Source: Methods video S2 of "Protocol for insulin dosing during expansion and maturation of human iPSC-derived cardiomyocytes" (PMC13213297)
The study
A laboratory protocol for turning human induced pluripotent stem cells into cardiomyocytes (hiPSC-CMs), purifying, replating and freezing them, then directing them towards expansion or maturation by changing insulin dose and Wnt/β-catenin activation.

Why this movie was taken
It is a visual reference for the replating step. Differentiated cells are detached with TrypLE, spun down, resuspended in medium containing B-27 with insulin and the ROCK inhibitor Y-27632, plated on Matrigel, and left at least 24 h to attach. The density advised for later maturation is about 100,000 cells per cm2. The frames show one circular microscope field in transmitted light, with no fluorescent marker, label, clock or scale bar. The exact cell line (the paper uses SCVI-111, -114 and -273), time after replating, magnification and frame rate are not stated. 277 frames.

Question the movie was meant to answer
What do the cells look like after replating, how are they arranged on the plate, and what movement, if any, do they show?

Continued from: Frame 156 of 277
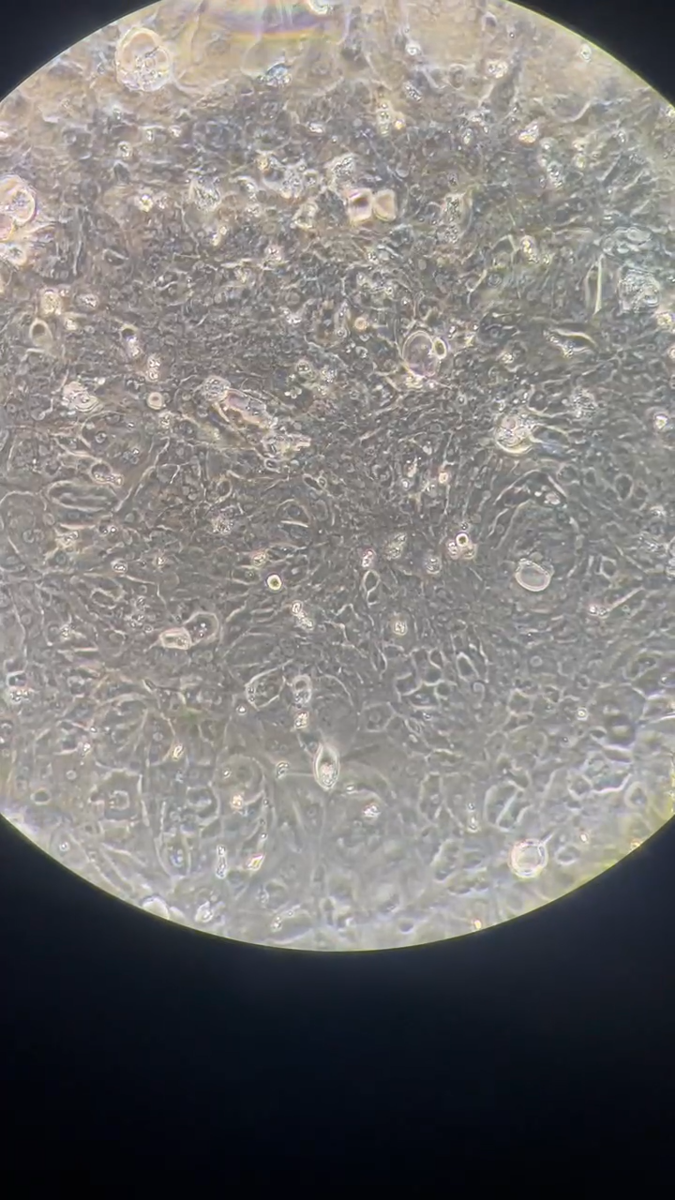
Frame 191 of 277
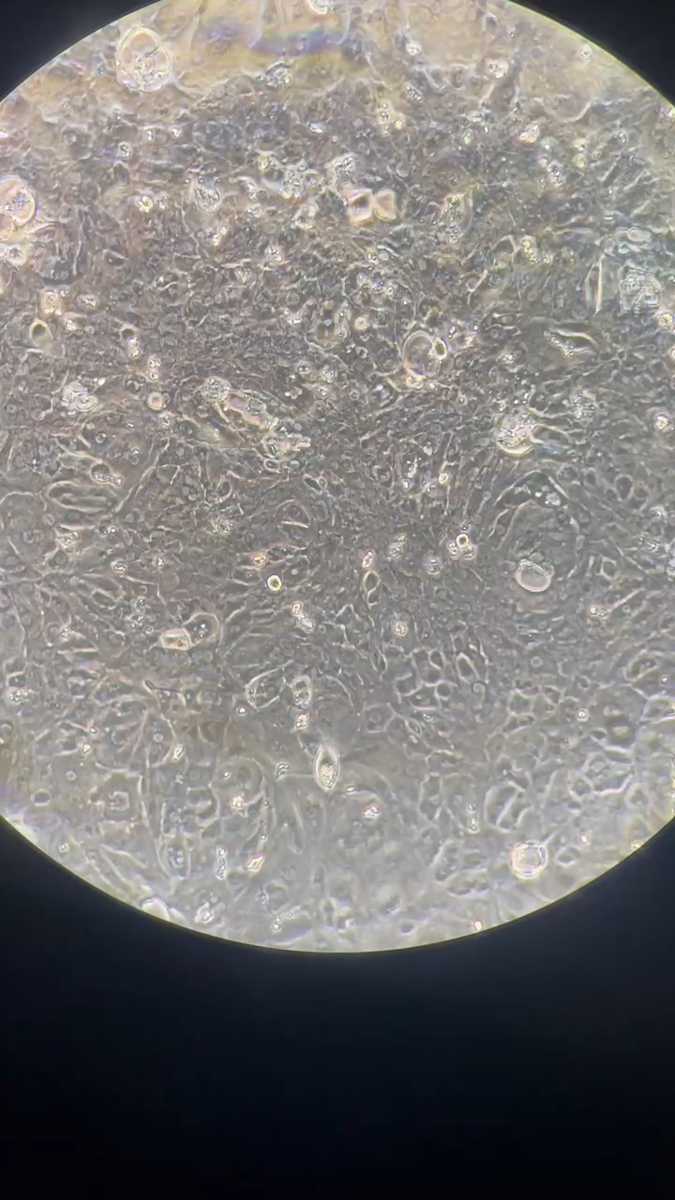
The sheet beats once more, from about frame 164 to 178, and even its bulkier structures take part. A bright, granular mound with slender processes or elongated cells fanning out from one side moves with each beat, and the fan is drawn toward it, further than the mound itself shifts, before both recoil. The large, clear, rounded body nearby and the small refractile one against it also swing with the sheet, first one way and then the other, so they are attached to it or embedded in it rather than floating above.

The mound is probably a clump that TrypLE did not fully separate, or cells that regrouped after plating, with its edge cells spread onto the Matrigel. Its movement is smaller than that of some nearby flat areas, so the mound may be a passive load pulled by the sheet; it could equally contain contracting cells, and displacement cannot tell which. The inward pull on the fan at least shows that force passes along those processes or the cells beneath them.

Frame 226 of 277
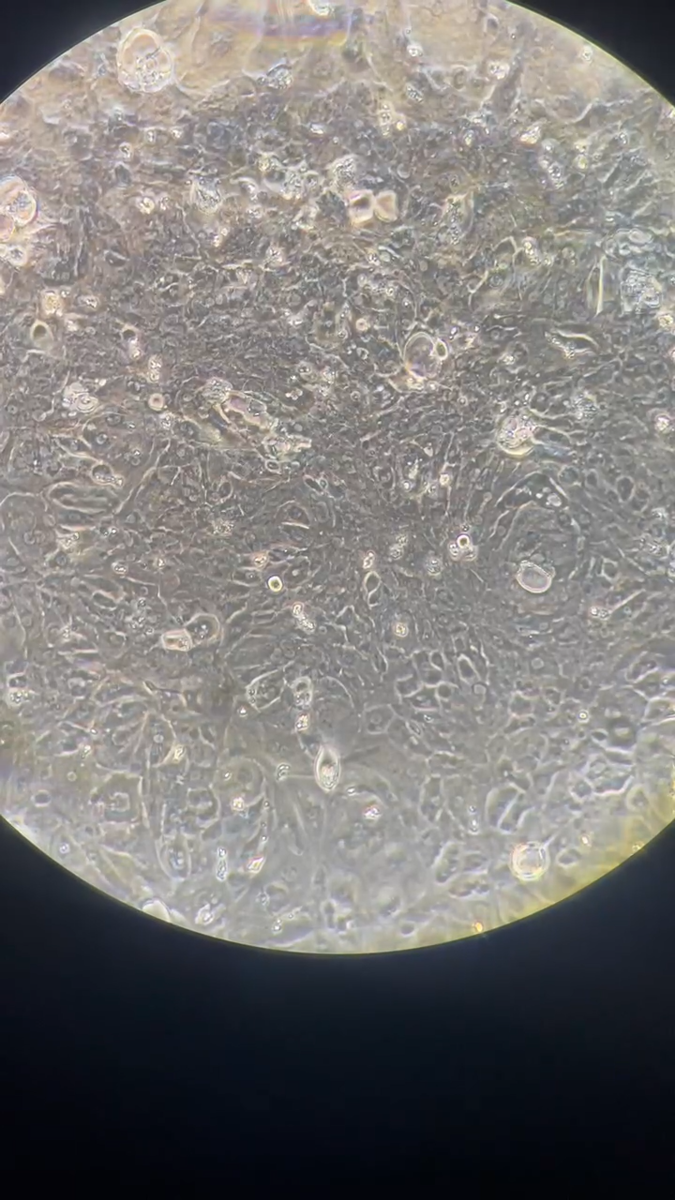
The sheet beats again from about frame 198 to 212, then rests to frame 226. This is the seventh contraction in the recording, counting the one already in progress at frame 1, and successive onsets remain 33–34 frames apart, so the pacemaker rhythm is very regular. The granular mound and its fan, the cells around the curved group's rounded body and the areas near the far rim repeat their earlier movements, while the polygonal cells and the spindle-shaped cell again shift only slightly.

The tint over the marginal cells strengthens and weakens unevenly and does not follow the beat. The large rounded cell still holds its strand and is tugged with each contraction, in keeping with a cell tethered to the sheet.

The tissue has therefore rebuilt more than a layer of attached cells: a stable rhythm shared across most of the field implies working sarcomeres in many cells and, probably, gap-junction coupling between them. Broad, thin cells with long borders now show at the opposite rim too. Because they appear at both margins, my earlier uneven-seeding explanation is less secure: edge optics may exaggerate their flatness.

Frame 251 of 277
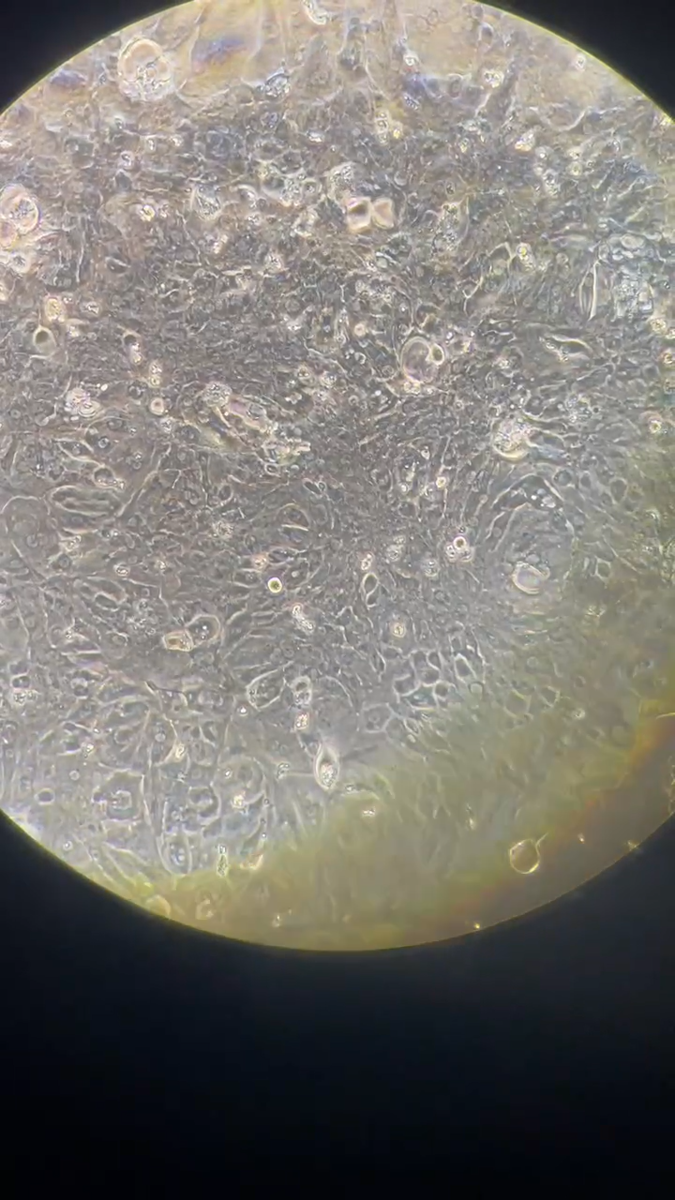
The sheet beats from about frame 231 to 246, on its usual rhythm, while the light over part of it fails. The image also shrinks slightly from about frame 231, the camera's doing, but cells still move relative to one another in the same pattern as before. Toward the rim, the flat cells lose their outlines as the tint sweeps inward. This is again failing phase contrast, without visible gaps, and contraction there becomes hard to follow.

The loss separates cells by thickness. The flat cells nearly vanish, probably because they are thin and well spread, and so bend light little. The large rounded cell keeps a sharp outline, consistent with a tall, poorly spread body. Its strand was already visible and stands out more clearly as the surrounding cells and bright halo fade; it still suggests tethering, but not whether the cell is dying or dividing.

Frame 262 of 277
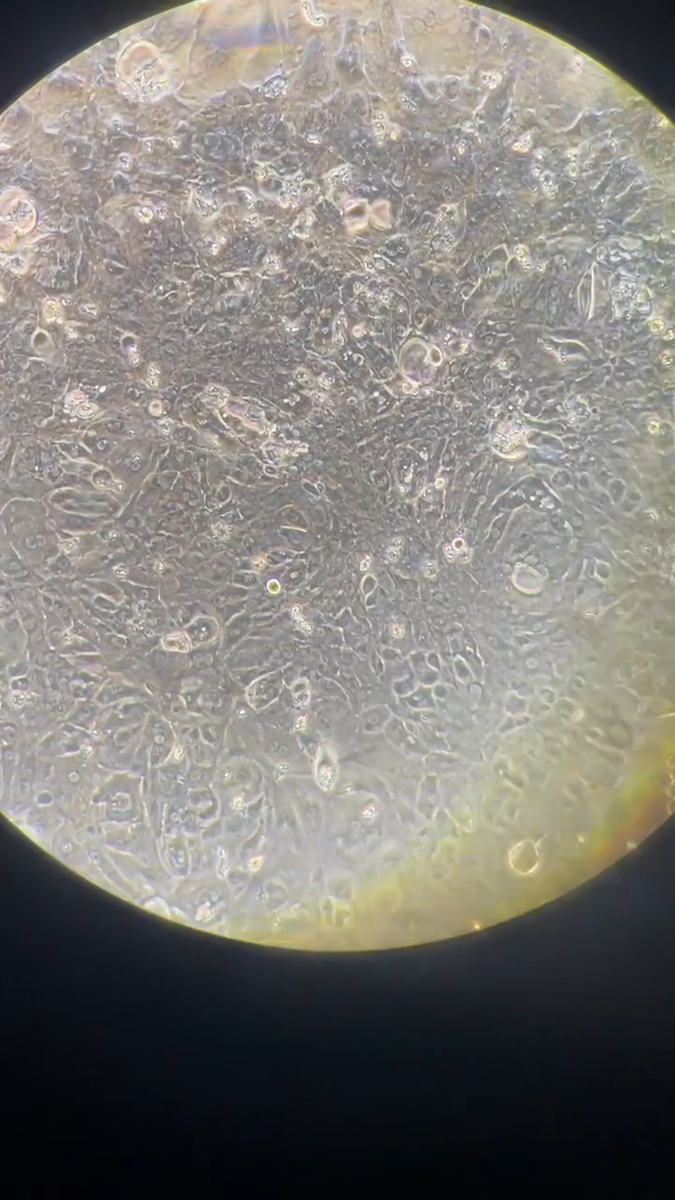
The sheet is in the pause between beats, and its marginal cells are still attached. Contrast over them worsens until about frame 257, then recovers, fastest in the last two frames. As it returns, rounded to polygonal outlines reappear between the polygonal group and the rim, with no visible gaps or recoil. The group therefore seems to continue into neighbouring cells rather than form an isolated island, though shape does not show whether those cells are myocytes or electrically coupled to it.

The large rounded cell keeps its outline and its strand, which looks fainter at frame 262 than at 251 as the light changes but is not lost. It neither grows nor retracts visibly.

The spindle-shaped cell and the polygonal cells neither shorten nor shift against each other, as expected this late after a contraction.

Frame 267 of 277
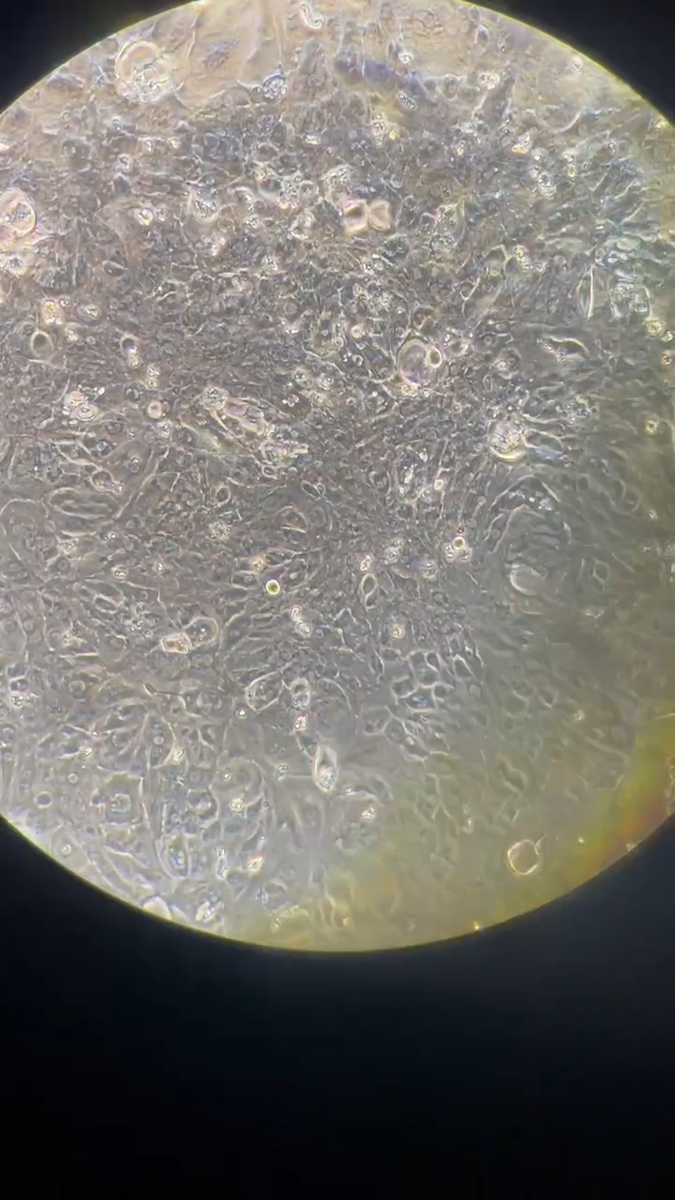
The sheet starts another beat at about frames 264–265. Where contrast is still good, cells are displaced through frames 265–267 in the same directions and order as in earlier beats, about 34 frames after the previous onset.

At the same time the cells between the polygonal group and the rim remain attached. Their joined outlines sharpen through about frame 265, begin to dull at 266, then fade abruptly at 267 without new gaps, so this is phase contrast failing again rather than cells detaching. Before the fade, curved borders close to the large rounded cell show that the sheet probably continues almost up to it.

That cell's short strand is distinct at frames 265 and 266, while its neighbours are still clear, and persists at 267, which supports tethering but leaves its fate open. The rounded body within the curved group, however, loses much of its bright outline at 267, so my frame 251 use of contrast loss to sort thin cells from tall ones was too confident: position in the uneven light matters too.

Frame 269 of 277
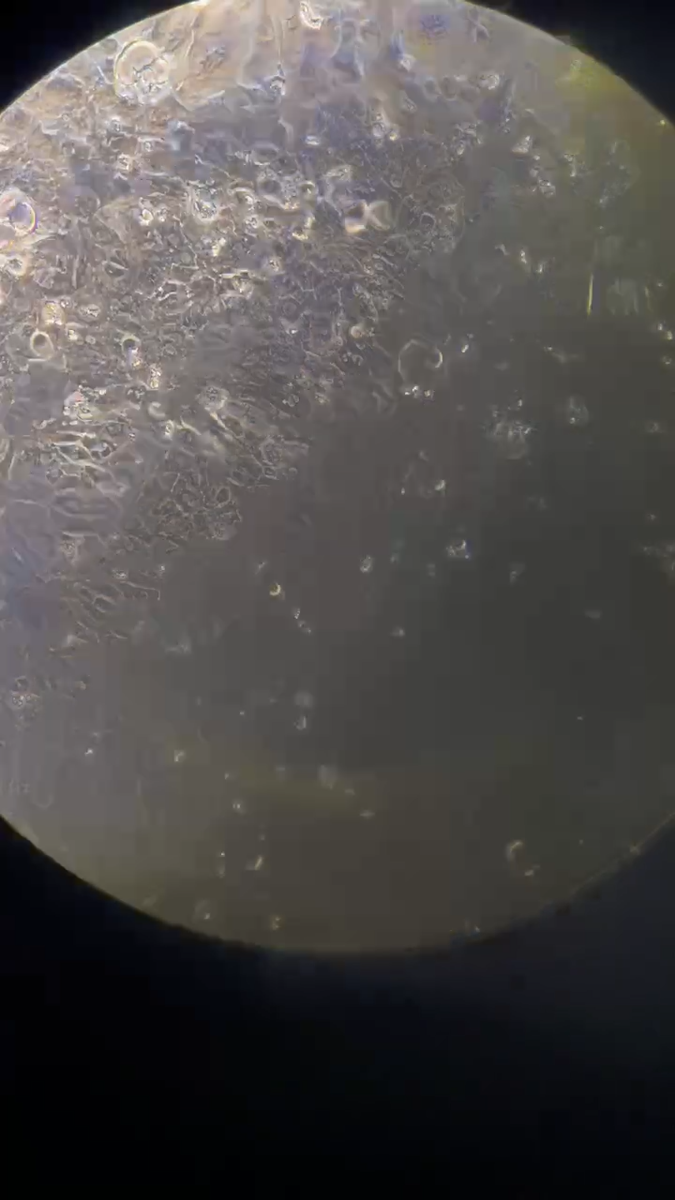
The sheet has probably stayed attached, although most of it disappears from view early in a beat. At frame 268 the cells still in clear view remain displaced much as they were early in previous contractions. The polygonal cells dim at that frame and are gone by 269, along with the curved group and much of the central sheet. Attached cells could not all let go of Matrigel and leave within two frames, and no curling edge or tear appears beforehand. Phase contrast is failing across the field, probably as the phone or light path shifts.

The remaining bright specks and granular clumps stay where they were, which argues against the sheet lifting. They are probably debris and rounded or dying cells that scatter light strongly enough to show without phase contrast. The large rounded cell shrinks to a partial rim, an optical loss rather than collapse, so its sharp outline is no dependable sign of height.

From frame 269 the rest of this beat can no longer be followed in the polygonal group.

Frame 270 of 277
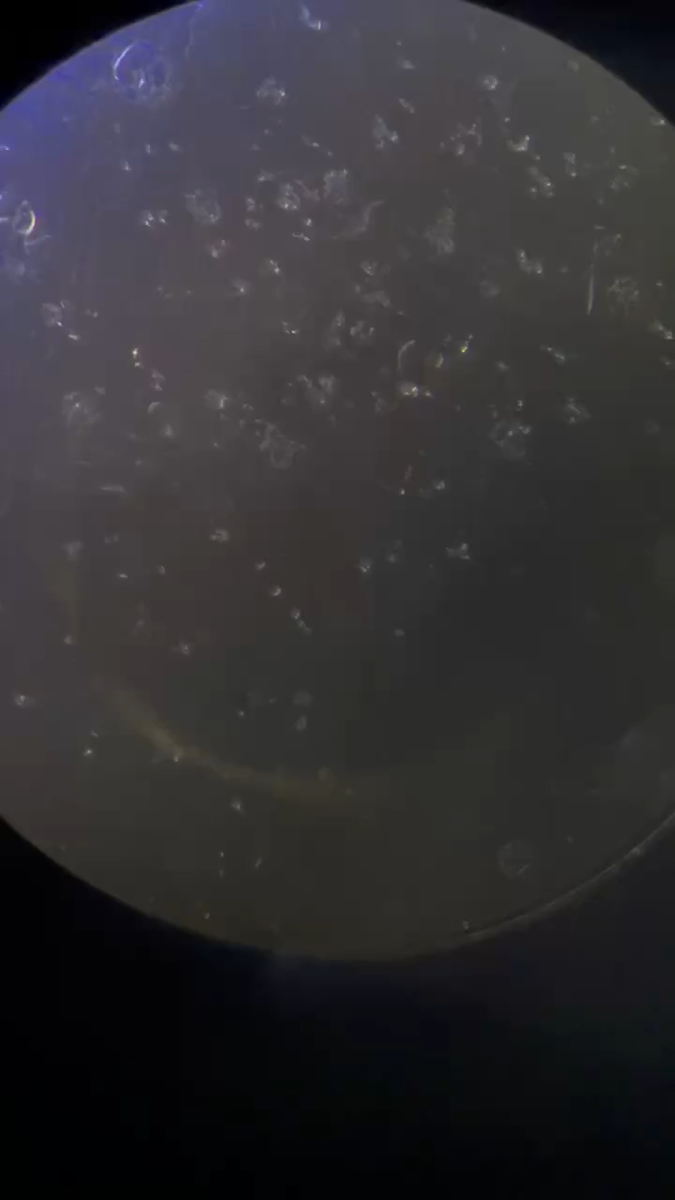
The sheet has probably not changed physically, but its last visible part now disappears in a single frame, far too fast for attached cells to release from Matrigel. The granular clumps stay in place, so the layer has not lifted or torn. Spread cells absorb little light and show mainly through the phase shift they impose, so they vanish once that contrast is lost.

What remains separates strong scatterers from clear cells. Several granular clumps persist, probably debris, dying cells or undispersed aggregates, and they are scattered throughout the sheet. Some smooth, ring-shaped cells beside them fade out, so I was too broad at frame 269 in expecting rounded cells in general to stay visible; some may be intact cells rather than dead ones. The division is imperfect, because a few large rounded bodies still show as arcs or faint discs.

Beating can no longer be judged anywhere in the sheet.

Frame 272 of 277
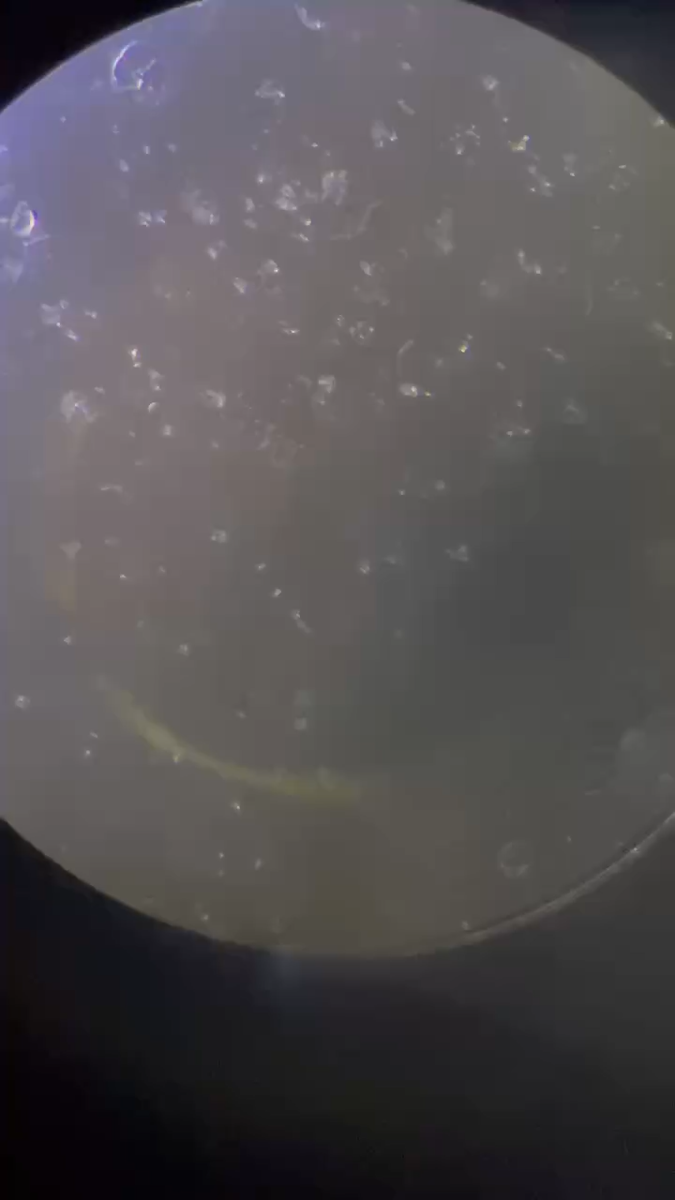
The sheet has probably not changed physically; it simply remains invisible, with the clumps that lie among its cells still in place. The field brightens by frame 272, yet no polygonal or spindle-shaped outlines return. This supports the view that the spread cells are hidden by lost phase contrast rather than by dim light: being thin and nearly transparent, they need that contrast to show.

Several small particles near the lower rim vanish at frame 271 and reappear in the same places at 272, so they did not drift off, and visibility in any single frame is a poor guide to what is there. That weakens my frame 270 use of it to separate strong scatterers from clear cells. Large rounded bodies near the rims persist as arcs or faint discs, without showing whether they are alive. Beating still cannot be judged.

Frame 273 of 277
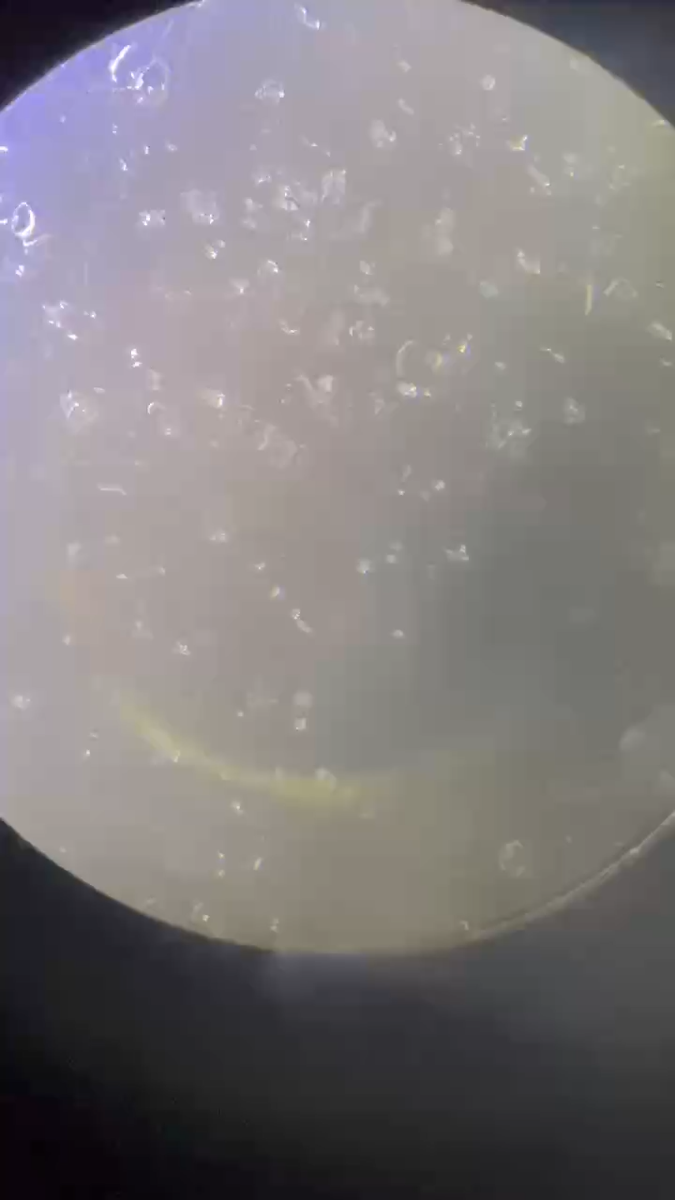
The sheet has probably not changed physically, and its spread cells remain invisible even though the field is now much brighter. This strengthens the reading that they are hidden by lost phase contrast, not dim light: thin, nearly transparent cells give too little signal of their own.

The thicker material among them does respond to the extra light. Granular clumps sharpen, and several curved or ring-like outlines become clearer in the upper and middle field, along with the large rounded bodies near the rim. These probably bend or scatter light at steep edges, so they can show without phase contrast. Their recovery in a single frame is far too fast for cells to round up, so they were almost certainly there already, and dim exposure helped hide them at frames 270–272. They could be rounded living cells, dying cells or debris.

The clumps keep their arrangement, which gives no sign of the layer lifting, but beating still cannot be judged.

